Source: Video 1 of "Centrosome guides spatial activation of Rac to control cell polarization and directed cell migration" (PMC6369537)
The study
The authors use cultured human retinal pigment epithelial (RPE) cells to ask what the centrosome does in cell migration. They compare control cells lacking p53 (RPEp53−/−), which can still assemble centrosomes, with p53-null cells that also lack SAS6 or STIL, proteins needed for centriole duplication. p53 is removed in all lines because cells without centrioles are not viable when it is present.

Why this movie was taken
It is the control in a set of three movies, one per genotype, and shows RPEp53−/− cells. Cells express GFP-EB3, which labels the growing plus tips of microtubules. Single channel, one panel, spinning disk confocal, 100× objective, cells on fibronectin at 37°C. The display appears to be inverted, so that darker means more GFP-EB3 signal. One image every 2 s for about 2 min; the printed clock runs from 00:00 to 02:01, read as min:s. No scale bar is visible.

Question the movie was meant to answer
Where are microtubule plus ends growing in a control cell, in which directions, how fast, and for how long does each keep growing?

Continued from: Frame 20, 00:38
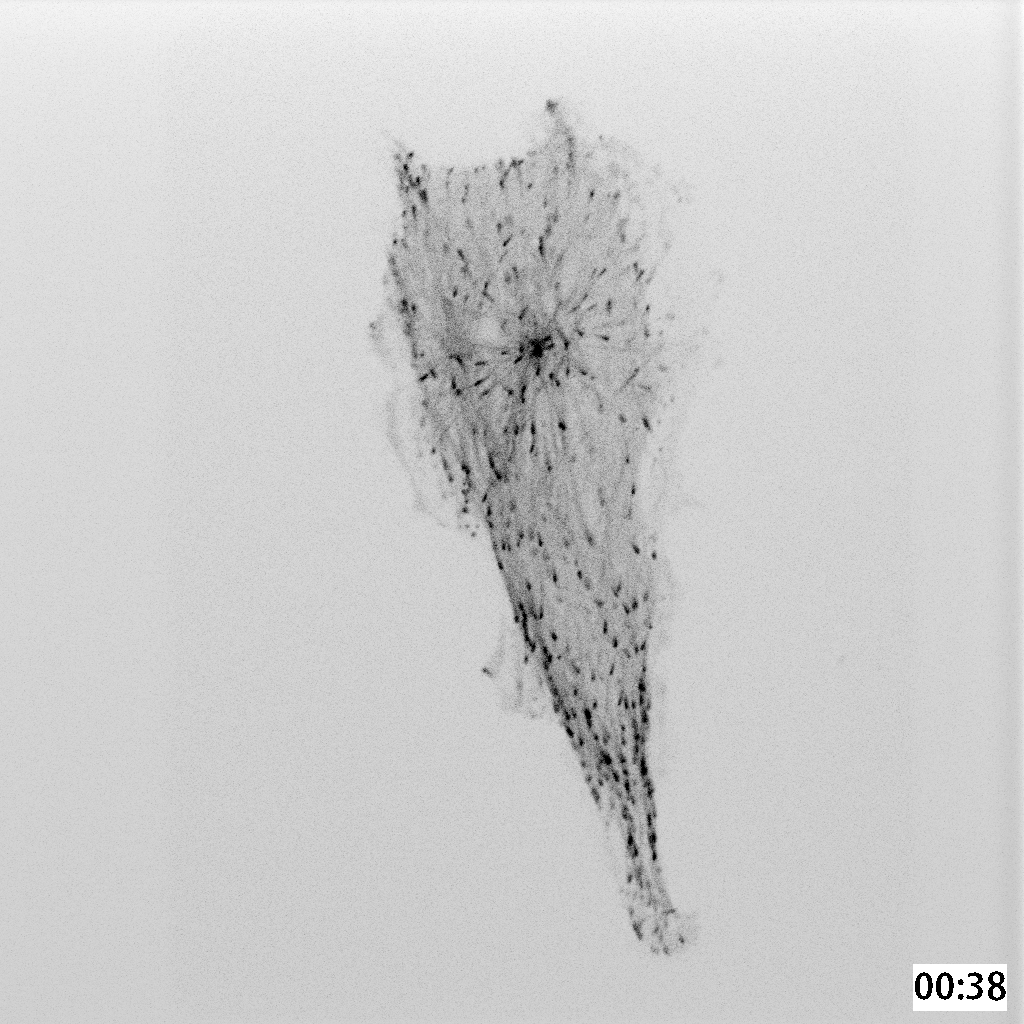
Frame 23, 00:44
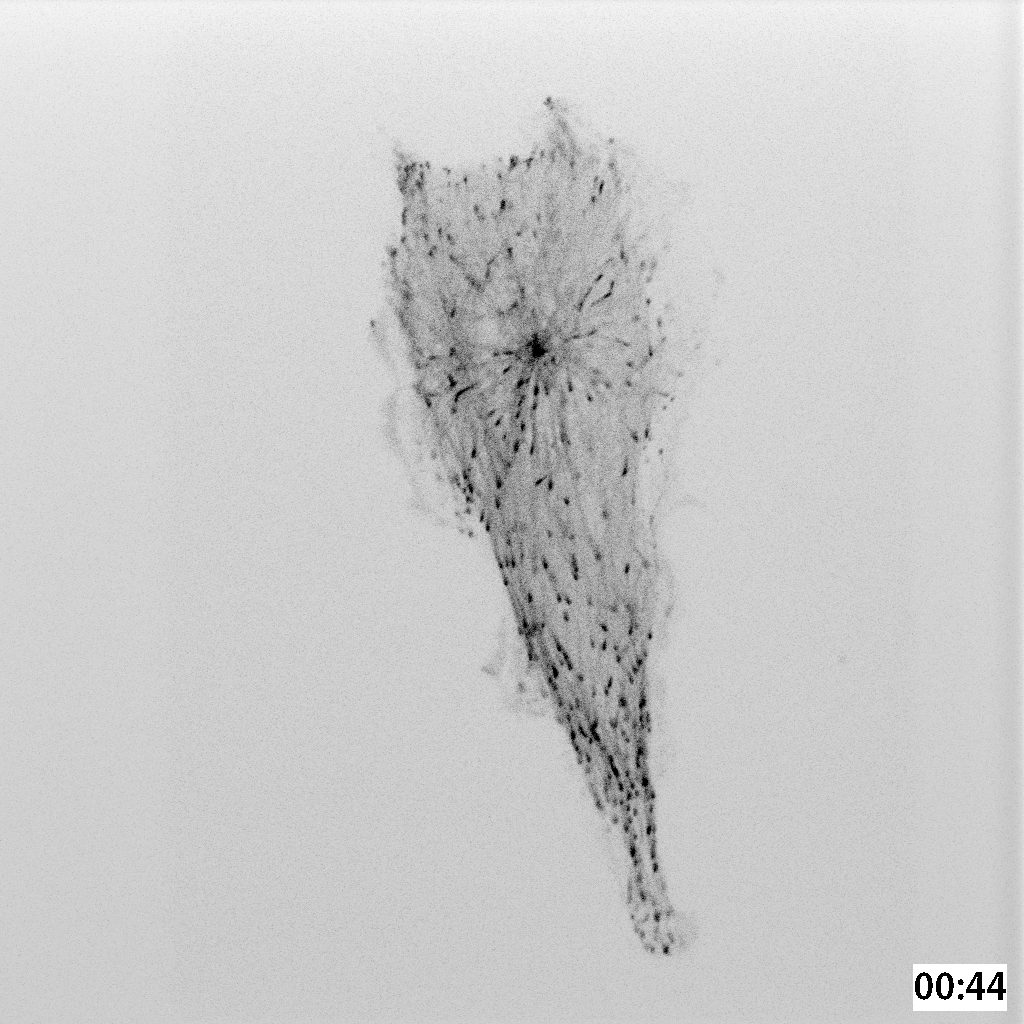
The centrosome now supplies the tail side most clearly. The star of comets at 00:38 gives way to a compact, dense focus by 00:42, while a fan of short files spreads tailward beneath it, several comets following one another along nearly the same radius. Repeated growth along shared tracks, whether newly nucleated or regrowing, would produce such files.

Toward the lateral edge on the broad side, two comets become long, slightly curved streaks by 00:44. They are advancing about a third faster than a typical tip in this cell. In other work, comet length in cells correlates with growth velocity [PMC8606533], so these ends are probably long because they are growing fast. Between centrosome and tail, one end grows obliquely across the cell axis while its neighbour advances farther tailward.

In the side protrusion, the spot at the outer tip drops to under half its peak by 00:42 but stays in the same place. Some plus ends have probably lost their caps there; a spot that neither moves nor vanishes may also include signal that is not a growing end. The spike on the broad end and the tail tip keep theirs. The clump at the taper keeps its place only as a population: several comets step tailward through it at ordinary speed while a few at the edge lag.

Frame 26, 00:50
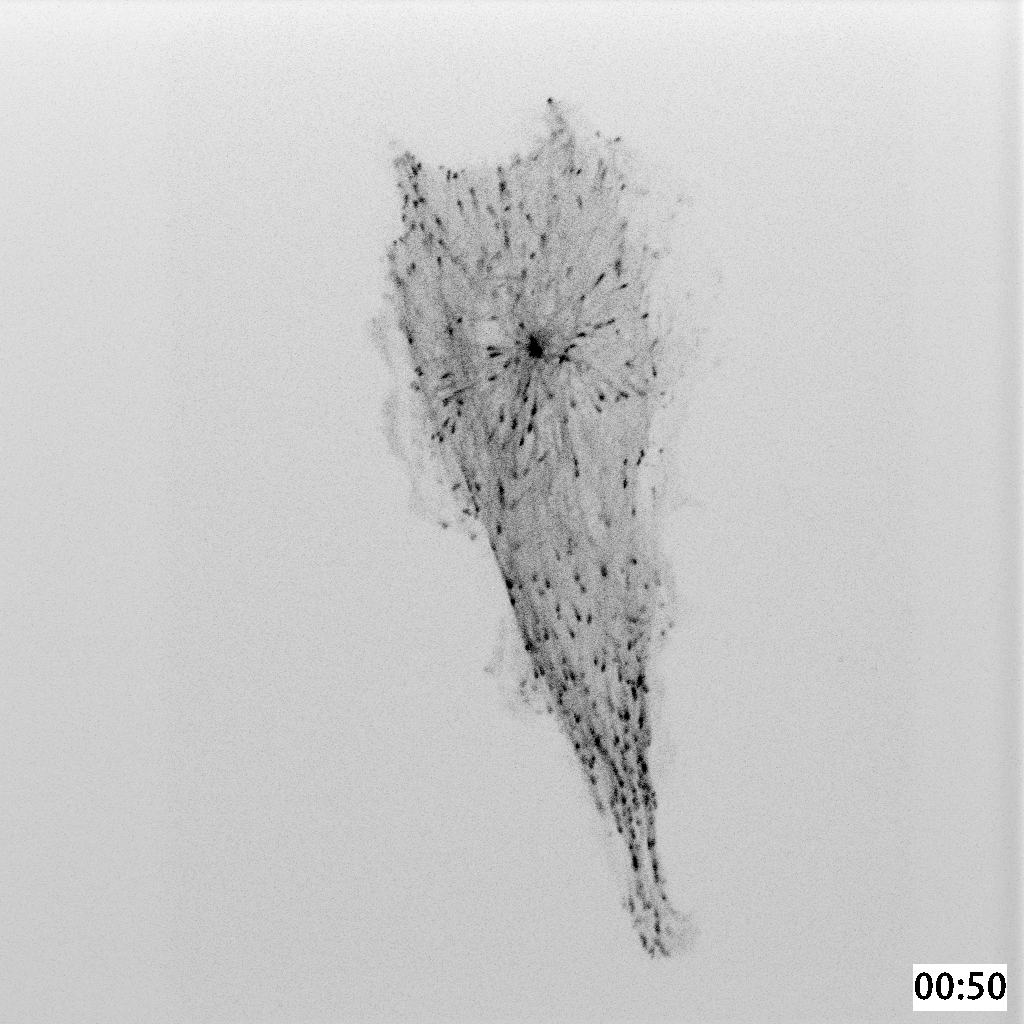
The array keeps growing outward, and an uneven stretch in it is now visible. Plus ends that were in mid-cell at 00:44 move on toward the tail base, while the next set is still fanning out tailward from the centrosome, so the stretch between them becomes sparse by 00:48. Uneven timing of starts near the centrosome would produce this, and random starts alone can bunch in this way; loss of caps in mid-cell could deepen the gap. The focus stays dense, and short comets flank it on two sides by 00:50, so supply continues.

Other comets of the fan gather as a parallel set approaching the lateral edge. Farther tailward, the clump at the taper thins, leaving a few dots near the cortex; arrivals there probably no longer match cap loss.

On the broad side, the two long comets stay single as they move outward, each covering more ground than a typical tip over the same seconds. That supports fast growth as the reason for their length. The row at the concave margin also thins, while outward-pointing comets line up behind it. Comets persist at the tail tip.

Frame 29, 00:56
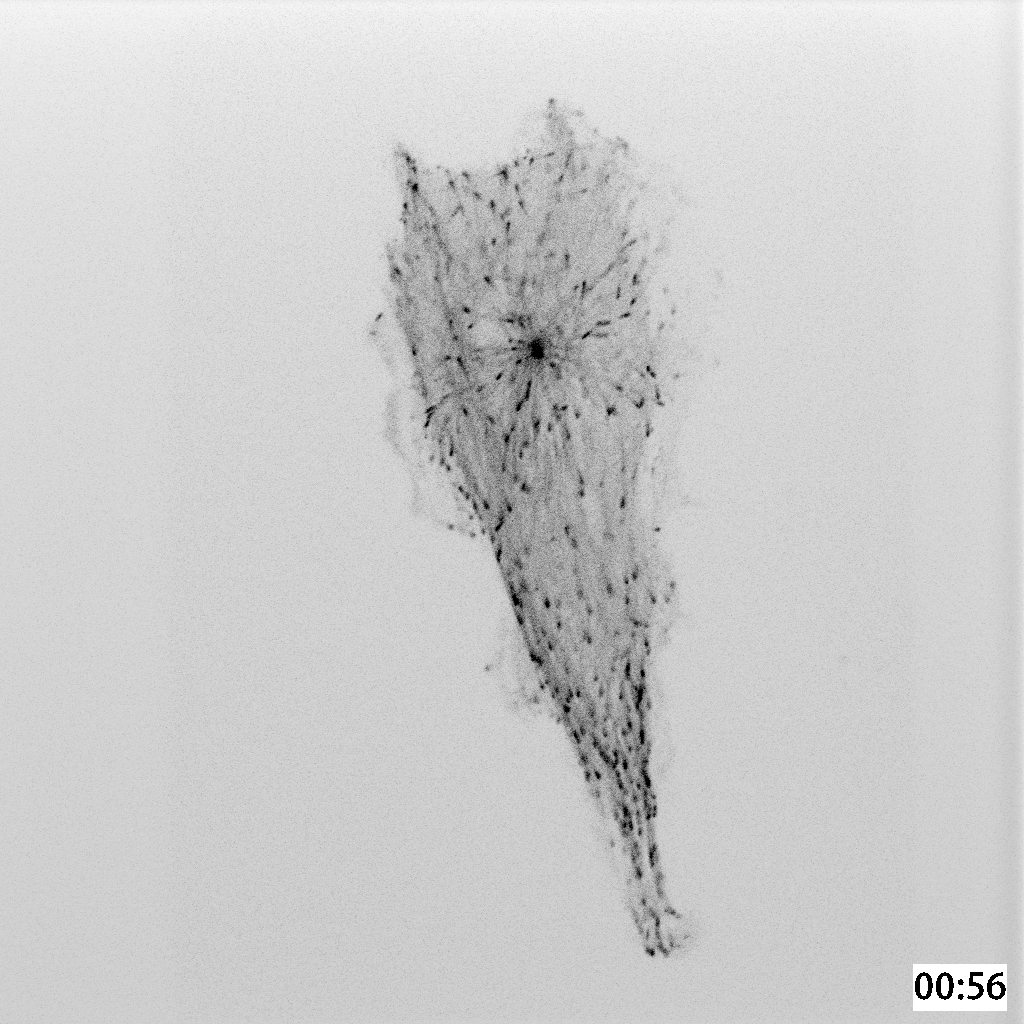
The gap in mid-cell is closing as the next set of plus ends grows into it, which favours uneven timing of starts near the centrosome, whether regulated or random, over cap loss in mid-cell. Two leading ends, one mid-cell and one near the margin opposite the taper, keep their comets throughout the 6 s and move tailward into the sparse stretch, while the older group advances toward the tail base. Just tailward of the focus, an elongated streak marks another set starting out.

The fan that was nearing the lateral edge now meets it. Some comets stack there as short oblique streaks, while others form a tailward row along the cortex to the taper, repopulating the thinned clump. Arrivals have probably overtaken cap loss again, helped by deflection along the edge.

At the concave margin, comets arrive again, and some align along it near the spike's base, which also fits cortical deflection. A GFP-EB3 spot builds up in the thin fringe beyond the lateral edge, probably a plus end probing the lamella. Comets persist at the tail tip.

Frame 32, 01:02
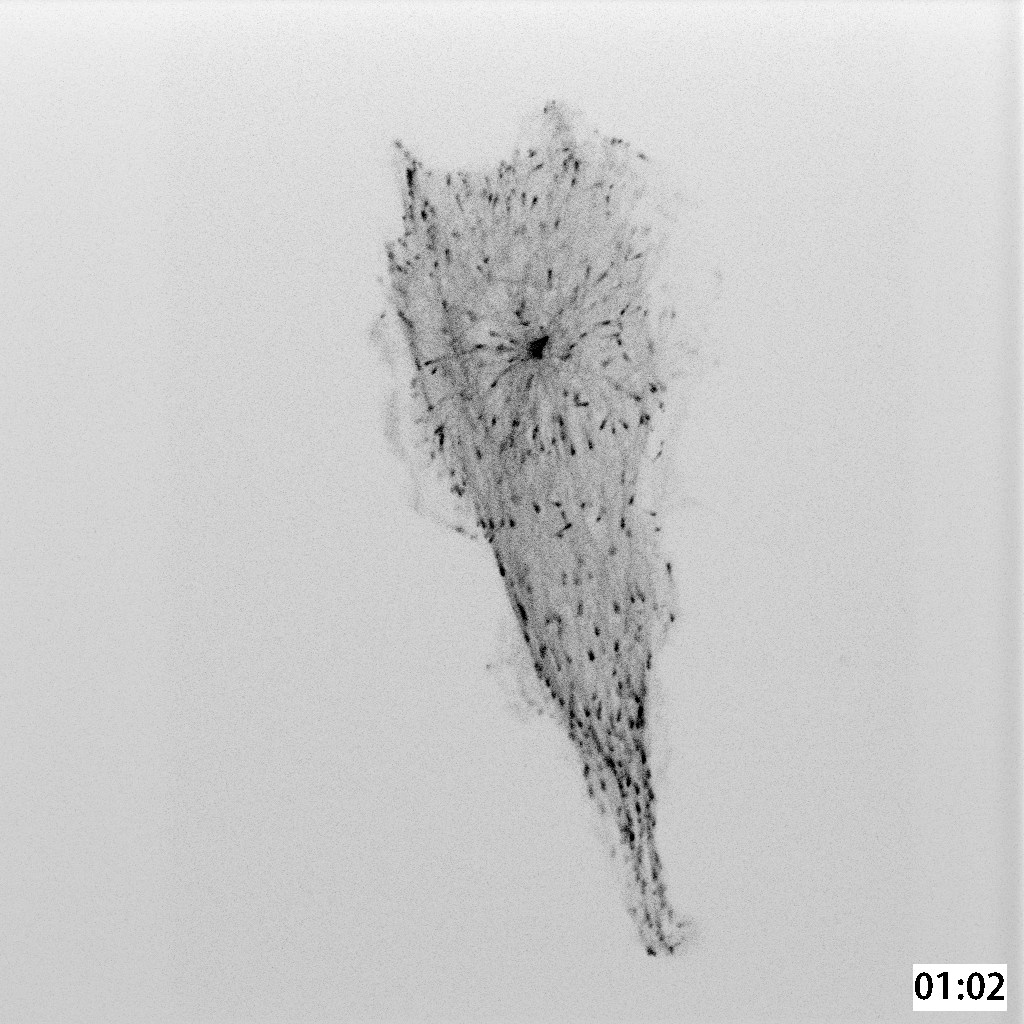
A group of plus ends is growing tailward from the centrosome roughly abreast. The streak just below the focus moves outward and separates into comets, which by 01:02 form part of a broad arc spanning much of the cell's width. Few comets remain between arc and focus, and a sparse band separates the arc from the mid-cell row ahead, so the gap has moved rather than closed. This is the clearest sign in the movie of starts bunched in time, although one such arc could arise by chance. One mid-cell pair still grows obliquely, so some microtubules stray from the radial pattern.

The focus becomes larger and angular by 01:02, probably as another unresolved set of plus ends starts out, though a focus shift could contribute. The lateral file refills and reaches the edge, so that path is used again.

Comets gather into a dense streak within the broad-end spike, suggesting bundled entry there. Beside the spike, a faint fringe on the concave-margin side brightens, perhaps a thin lamella spreading or coming into focus. The spot in the lateral fringe fades, consistent with only transient probing.

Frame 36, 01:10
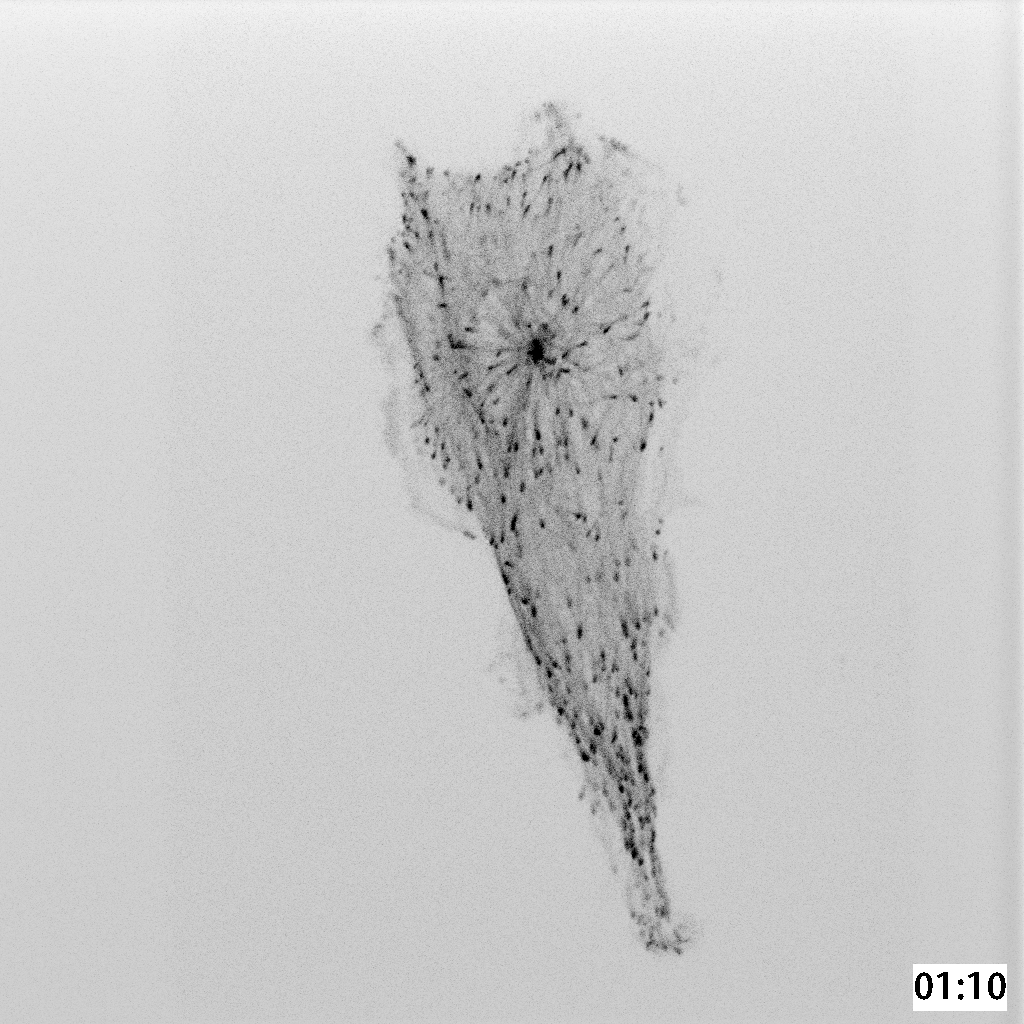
Plus ends launched from the centrosome keep growing tailward in both the arc and the row ahead of it. The arc's front advances modestly over the 8 s, about as far as a comet on the lateral file moves outward, so growth rates are similar in the two directions. In the mid-cell row, most ends that point along the cell axis advance tailward by much the same distance, so the row spreads out as they leave. The few oblique members stay at nearly the same level because they grow across the axis rather than down it. The sparse band ahead of the arc therefore moves with the growing ends and does not require that the row stop.

The angular focus shrinks and rounds while small comets appear around it, especially toward the broad end and obliquely tailward. This supports the view that unresolved new plus ends had enlarged it.

Comets also line up along an oblique fibre between the centrosome and the lateral edge, perhaps guided by a microtubule bundle. In the broad-end spike, the dense streak gives way to a spot nearer the tip, as expected if some ends grew onward while others lost their caps.

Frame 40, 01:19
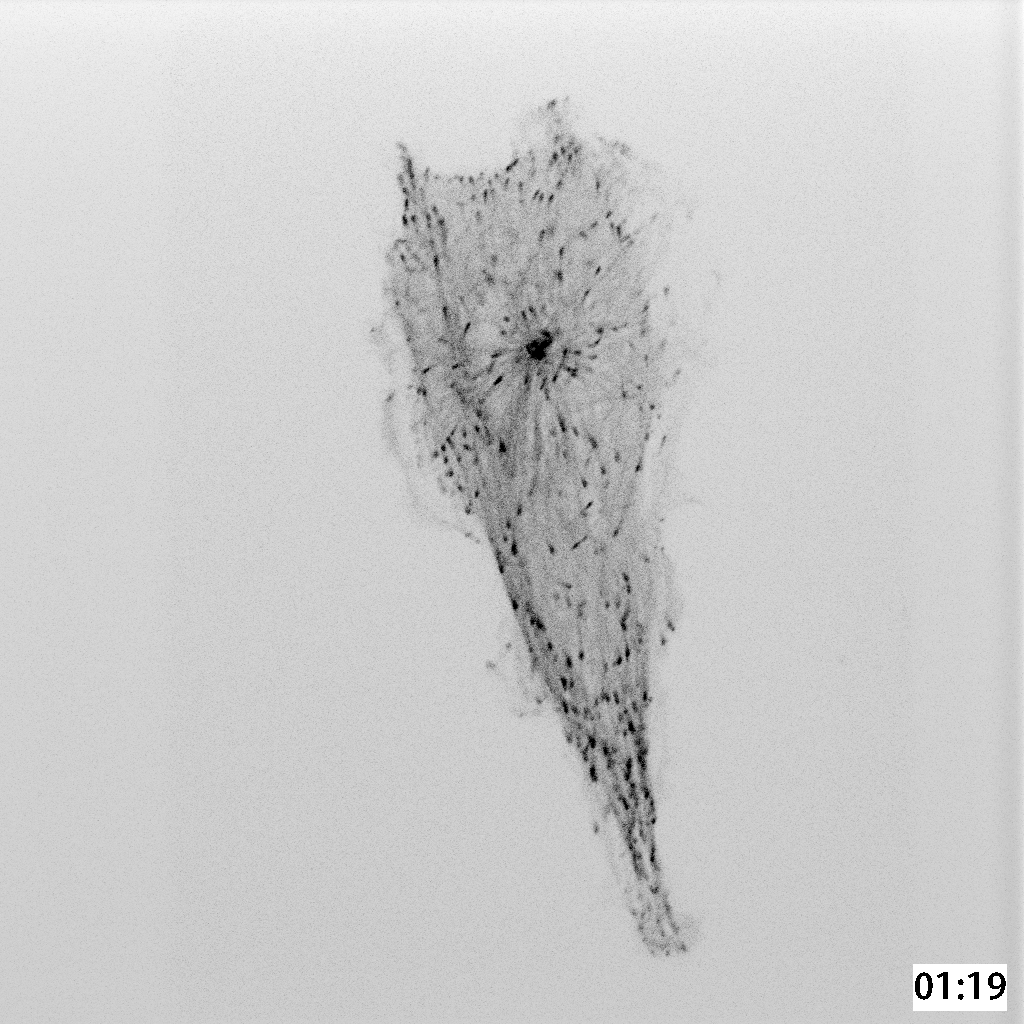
The centrosome is starting more microtubules as the previous arc of plus ends disperses. The tailward arc loses its even front: a few ends run ahead into mid-cell, others lag, and fewer comets remain by 01:19. Individual ends in it have grown at rates differing up to about twofold, so unequal growth, with some cap loss, probably breaks the front up within seconds. Several mid-cell ends now point obliquely, again departing from a strictly radial course.

The focus enlarges and becomes irregular by 01:19, with short comets spaced around its broad-end side and obliquely tailward. New growth is therefore probably starting in several directions, though a focus shift could add to the enlargement.

Comets collect in short rows at the lateral edge above the taper, where arrivals again seem to exceed cap loss. Others line up along the concave margin. The side protrusion regains a spot at its outer tip from about 01:14, probably a re-entering plus end, so its earlier emptying was temporary.

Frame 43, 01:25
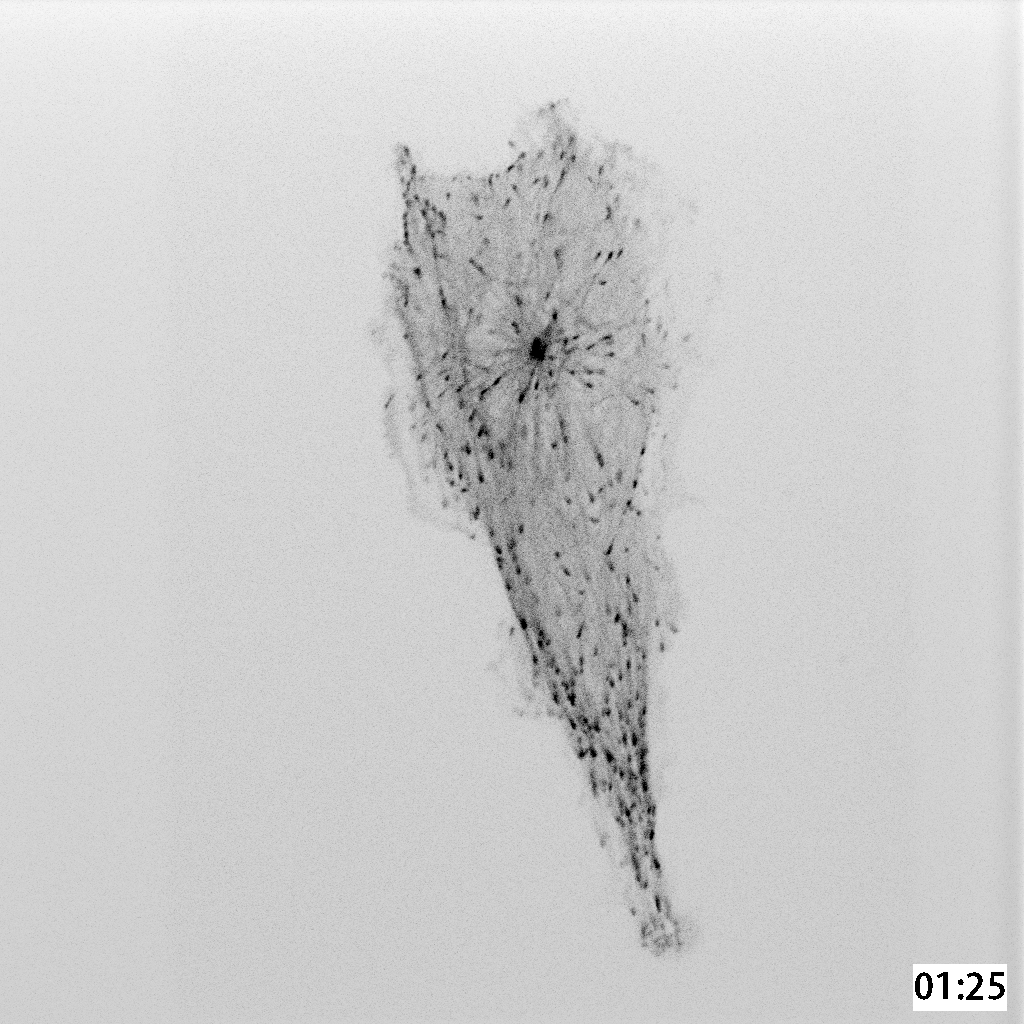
The centrosome's newest tips now spread outward as files of comets. Its irregular, lobed focus becomes compact while comets move outward toward the lateral edge above the taper and on the opposite flank, where several trail faint fibres back toward it. This supports several unresolved plus ends starting out close together in time, though a focus shift cannot be excluded. By 01:23 a short projection toward the broad end hints at further starts.

Between centrosome and tail, one tip advances obliquely in small, similar steps for the full 6 s. Along the margin opposite the taper, two comets follow the same inward-slanting line tailward, consistent with shared guidance by a bundle or the cell edge. At the taper, the clustered ends draw out into tailward-pointing rows, so many are still growing rather than stalled.

Comets thin at the concave margin, and the side protrusion's tip spot fades, as expected if plus ends pause or lose their caps soon after reaching the cortex.

